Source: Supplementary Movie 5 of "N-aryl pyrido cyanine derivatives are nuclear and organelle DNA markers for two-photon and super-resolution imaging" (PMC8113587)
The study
The authors make a series of small synthetic dyes meant to label DNA in living cells without UV excitation. They characterise the dyes in the test tube, then try them in cultured mammalian cells and in Arabidopsis tissues with several kinds of microscope.

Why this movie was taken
It is part of the tests of one dye, PC1, in living plant tissue under two-photon excitation. The root tip of a wild-type (Col-0) Arabidopsis thaliana seedling was stained with 5 µM PC1, whose fluorescence rises strongly when it binds DNA. The dye was excited at 1000 nm. There is a single greyscale panel, in which brighter means more PC1 fluorescence. A stack of 50 planes, 2 µm apart, was taken every 2 min; each frame is a maximum projection of the middle 25 planes. The printed clock runs from 0 to 138 min over 70 frames. Scale bar 20 µm.

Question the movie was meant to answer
What does the PC1 signal show in a living root tip imaged repeatedly by two-photon microscopy, and how do the root and its cells behave over the recording?

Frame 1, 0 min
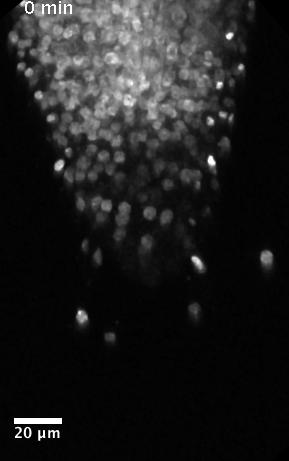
The growing end of an Arabidopsis root is a meristem sheathed by a root cap. Around a small quiescent centre, stem cells feed files of small dividing cells that are displaced shootward, where they later elongate; tipward, they renew the columella and lateral root cap, whose oldest cells are shed or die. Between divisions each nucleus holds its DNA around a nucleolus; in mitosis that DNA condenses, separates and is packed into two daughters.

PC1 has entered the tissue and bound mainly nuclear DNA: the meristem is crowded with rounded nuclei about 4–6 µm across, several with dim centres that are probably nucleoli, which contain little DNA. The haze between them in the upper meristem probably combines overlapping nuclei from 25 projected planes with some cytoplasmic dye. Toward the tip nuclei become sparser, as expected for larger, vacuolated cap cells, and a few isolated ones lie ahead of or beside the root, probably in outermost or detaching cap cells whose walls are unstained. Small, intense nuclei along the flanks may belong to dying lateral cap cells with compacted chromatin, or simply to cells that took up more dye. I cannot identify a clear mitotic figure yet. The test is whether stained cells keep growing and dividing under repeated two-photon scanning.

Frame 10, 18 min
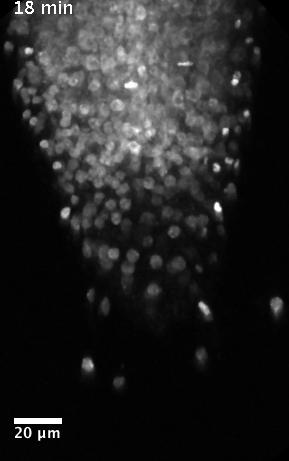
Two meristem cells have entered mitosis, so stained cells remain able to condense and align their chromosomes under the scan. In the upper central meristem, one nucleus turns from a rounded ring at the start into a compact bright mass by 4–6 min, and by 8 min its PC1-labelled chromosomes form a metaphase plate about 5 µm wide. A second, a large ring-like nucleus to its right, has condensed by 12 min and forms a thin plate by 16 min. Both plates lie across the root axis, so their spindles probably run along it, the orientation that adds cells to an existing file. Neither has separated by 18 min.

The whole tip advances about 20 µm, roughly 1 µm/min, with nuclei keeping nearly the same spacing. Elongating cells shootward of the field probably push it forward, although uniform motion alone cannot exclude stage drift. The isolated nuclei travel too, so their cells are probably still attached to the cap, perhaps by mucilage.

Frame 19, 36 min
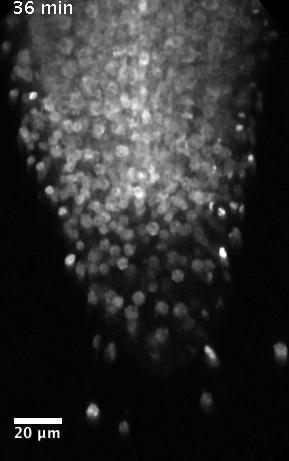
Both dividing meristem cells have now separated their chromosomes, so PC1-bound DNA can still be pulled apart under the scan. The first cell's plate holds until 18 min and is already two parallel bars about 4 µm apart at 20 min. The second is still a single plate at 24 min and split by 26 min. Metaphase thus lasts roughly 12 min in each, whereas separation is nearly complete within two scans, as expected if sister chromatids lose cohesin together once the spindle checkpoint is satisfied.

The sets part along the root axis, confirming the inferred spindle direction, and stop about 5 µm apart. The first pair dims and blurs by 32–36 min and the second begins to at 36 min, probably as chromatin decondenses in telophase. A phragmoplast is probably building the new wall between them, but PC1 does not label it.

The tip advances another 19 µm at nearly the same rate, cap nuclei included. Two intense right-flank nuclei start to dim after about 26 min while several neighbours hold steady. DNA loss in dying cap cells or a slow exit from the projected planes would both look like this.

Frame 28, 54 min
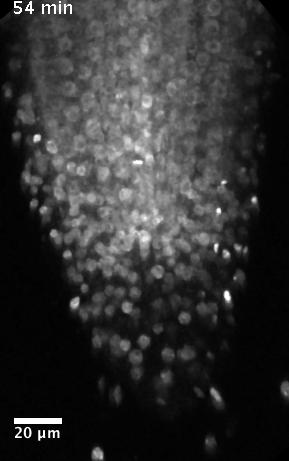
A third meristem cell has aligned its chromosomes, so stained cells are still entering mitosis after nearly an hour of scanning. Near the central axis, PC1-bound DNA is a small, intense mass at 48 min and a sharp plate about 4 µm wide by 52–54 min. Spindle microtubules have probably captured the kinetochores and drawn them to the midplane. The plate lies across the root axis, predicting another division along the file, though the chromatids have not yet parted.

The tip advances another 18 µm, with spacing between nuclei nearly unchanged from meristem to cap. Growth within this zone is too slow to stretch it noticeably, consistent with a push from elongating cells farther shootward.

The two right-flank nuclei that had begun to dim are almost gone, while others beside them stay bright. Two small flank nuclei look brighter, but they also dip together at 38 and 48 min. Such shared dips point to focus changes in nuclei near the edge of the projected depth, so the brightening need not mean chromatin compaction.

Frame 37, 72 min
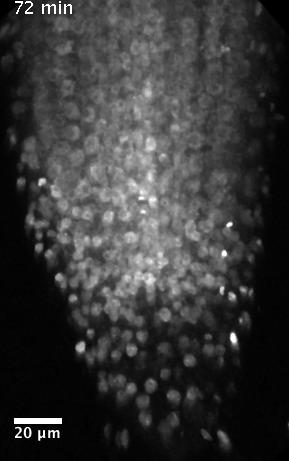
The third meristem cell has pulled its chromosomes apart, so a nucleus stained and scanned for an hour still completes anaphase. Its PC1-labelled plate holds through 60 min, tilting slightly as the spindle probably rocks, and at 62 min it is two parallel sets about 3 µm apart along the root, as predicted. From its formation at about 52 min, metaphase again lasts roughly 10 min, so repeated scanning has not obviously slowed this step. The sets are 5–6 µm apart by 64–66 min and then stop, the limit probably set by the length of this short cell. At 72 min they are still small and bright, so the chromatin has not visibly decondensed.

Another meristem cell, nearer the right flank, enters mitosis: its nucleus becomes a beaded ring at 70 min and a compact mass at 72 min, probably late prophase passing into prometaphase.

The tip advances another 18 µm with internal spacing preserved, carrying the farthest cap nuclei out of view. One bright right-flank nucleus loses about half its signal between 58 and 72 min while others stay steady or brighten slightly. Flank nuclei therefore do not share one trend, and DNA loss or slow movement out of the projected planes could explain this one.

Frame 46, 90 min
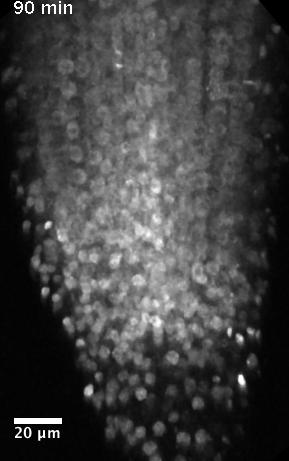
Meristem cells are still entering and finishing mitosis after 90 min of scanning, now in several files. In the upper meristem, a fourth cell has PC1-labelled chromosomes condensed into a compact mass by 76 min and aligned in a plate at 80–86 min. They are parted along the root axis by 88 min, about 5 µm apart at 90 min. This repeats the earlier pace.

Nearer the right flank, two cells lie side by side in adjacent files and show thin transverse plates together at 78–80 min. The first, condensing since 70 min, forms its plate by 74 min and parts its chromatids at 82 min; the two faint sets are about 5 µm apart by 84 min. The second stays in metaphase through 90 min. Neighbours in different files thus divide at nearly the same time without being exactly in step. The third cell's sets dim and blur, probably as telophase chromatin decondenses.

The tip advances another 18 µm. Two small intense right-flank nuclei fade strongly while others just tipward stay bright. Nucleases such as BFN1 are known to degrade DNA in dying root cap cells (PMC11556792), but these two nuclei brightened and faded nearly together, so they may simply have passed through the projected planes.

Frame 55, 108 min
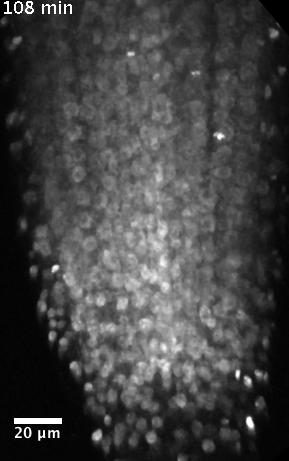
Three more meristem cells are in mitosis at once, so stained cells still enter division after about 100 min of scanning. In the upper central meristem, a fifth cell has compact chromosomes by 94–96 min and a transverse plate at 100–108 min. A sixth, to its right, shows clumped chromatin at 100 min and a plate from 102 min; neither has separated its chromatids. The seventh, tipward of these, shows the fastest change: a beaded ring of PC1-bound DNA at 104 min collapses into a bright irregular mass by 108 min. This is probably late prophase giving way to prometaphase, as the nuclear envelope breaks down and microtubules gather the chromosomes.

The fourth cell's daughter sets stop about 6 µm apart and fade by 100 min, consistent with telophase decondensation. The remaining right-flank plate loosens at 92 min and gives way to two faint sets about 4–5 µm apart at 94–98 min. That cell has therefore probably completed anaphase, after a metaphase of about 14 min, though its signal is weak.

The tip advances another 18 µm with spacing preserved. The cap shows no mitotic figures, and its remaining intense right-flank nuclei stay bright.

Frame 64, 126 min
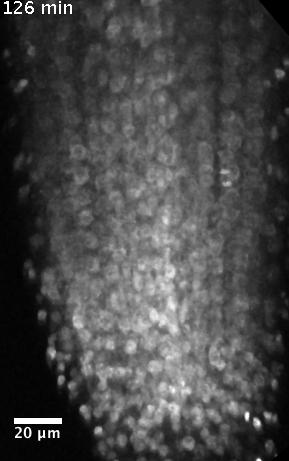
Three meristem cells complete chromosome segregation within 10 min of each other, after nearly two hours of scanning. The fifth cell's plate gives way to two faint sets at 110 min and the sixth's at 112 min; the sixth's are clear and about 5 µm apart at 116–118 min. The seventh gives the clearest full sequence so far. Its chromosomes, still an irregular mass at 108 min, form a plate by 110 min that tilts but holds at 116 min. At 118 min there are two sets, and by 120 min they are about 5 µm apart along the root axis. Late prophase to separated sets took about 14 min, and metaphase about 8 min, no longer than in earlier cells, so the scan is not visibly prolonging the spindle checkpoint. The sets then stop and dim by 126 min, probably beginning telophase.

An intense left-flank nucleus, slightly brighter at 108–112 min, shrinks and dims at 114 min and is gone at 116 min while its neighbours remain. Loss within one or two scans is faster than the gradual fades seen on the right flank. It fits rapid DNA loss in a dying cap cell, although sudden movement out of the projected planes is possible.

The tip advances another 18 µm with spacing preserved, at about 0.99 µm/min, roughly a tenth slower than in the first 18 min.

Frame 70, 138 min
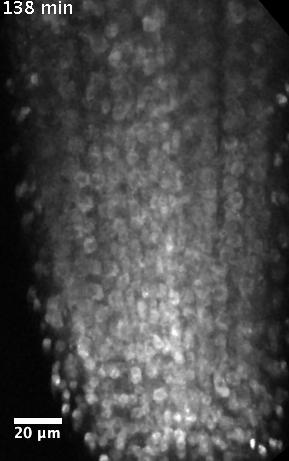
The seventh meristem cell appears to be leaving mitosis: its two chromosome sets, compact and about 5 µm apart at 126 min, are faint and broader at 128 min and lost among neighbouring nuclei by 130–132 min. They fade about 10 min after separating, probably as telophase chromatin loosens and PC1-bound DNA spreads through a larger volume. Reformed daughter nuclei cannot be picked out, and some of the loss could be focus.

No other cell makes a convincing plate or anaphase. A thin transverse band in the upper central meristem sharpens at 134 min but blurs again by 138 min, so I would not call it metaphase. With so few divisions in view, a 12-min gap does not show that the cell cycle has stopped.

The tip advances another 11 µm, about 0.95 µm/min, with spacing preserved. The advance is thus slightly slower than at the start but has not stopped. The intense right-flank cap nuclei persist, so bright PC1 signal there does not predict imminent DNA loss. One left-flank cap nucleus brightens by about a quarter by 132 min, perhaps as its chromatin compacts. Overall, stained cells divided and the tip kept advancing, although subtler harm would need an unstained, unscanned control.

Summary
The Arabidopsis root tip grows by coupling division in the meristem to elongation farther shootward, which pushes the meristem and its cap forward. PC1 bound mainly nuclear DNA, showing interphase nuclei as rounded bodies or rings around probable nucleoli, and chromosomes as beaded rings, compact masses, plates and paired sets.

Nine meristem cells were caught in mitosis, and all appear to have separated their chromosomes. The numbered cells split at 20, 26, 62, 88, 110, 112 and 118 min. Two side-by-side cells near the right flank split at 82 and, faintly, at 92–94 min. Metaphase lasted about 8–14 min, with no slowing over the recording, and chromosomes parted along the root axis. The sets then dimmed, probably as telophase chromatin loosened. No convincing new mitosis appeared after 126 min.

The tip advanced about 139 µm in 138 min, slowing slightly from 1.08 to 0.95 µm/min, with nuclear spacing stretched by only about 1%. Cap cells showed no mitosis.

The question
PC1 reports nuclear DNA and its condensation and segregation in living meristem cells, and the movie shows this clearly. The seventh cell is the best sequence: beaded ring at 104 min, irregular mass at 108, plate at 110–116, two sets at 118–120. Paired sets are also plain at 20 and 72 min. Cells entered and completed mitosis, and the tip kept advancing, throughout most of the scan.

The movie only partly answers whether staining and two-photon exposure are harmless. There is no unstained or unscanned control, and divisions are few. Elongating cells lie outside the field, so growth as the cause of the advance is inferred. It is supported by Supplementary Movie 3, where another PC1-stained root, imaged at 488 nm, grew through its field at roughly 1.4–2 µm/min. The pace here, about 60 µm/h, lies near the low end of the 50–250 µm/h reported for tracked Arabidopsis roots (PMC5498147), so slight slowing by dye, light or mounting cannot be excluded.

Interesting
The root may be bending shootward of the field. Nuclei across the whole field turn together by about 4° over the recording, 3° by 108 min, the left side advancing faster. The turn is steady and nearly rigid, so the visible zone itself is not curving. Unequal elongation of the two sides could do this, as in nutation or gravitropism. Confidence in the rotation is high, in its cause low: simple stage translation would not rotate the tip, but a shifting seedling could. Tracking a wider field with fixed reference beads would test it.

Daughter chromosome sets reach about 5–6.5 µm apart within two to four scans and then slow or stop. Cell length or spindle length may set this limit. I am confident of the spacing but not the cause; PC1 with plasma-membrane and microtubule markers, in cells of different lengths, would separate these.

Intense flank nuclei are lost in two ways. Several on the right fade over 10–30 min; two of these brightened, flickered and faded nearly together, which suggests passage through the projected planes. One on the left vanishes between 114 and 116 min while its neighbours remain, which better fits DNA degradation in a dying cap cell, a process in which the nuclease BFN1 is known to act (PMC11556792). Confidence is low to moderate. Full stacks with a cell-death reporter, and *bfn1* mutants, would test it.

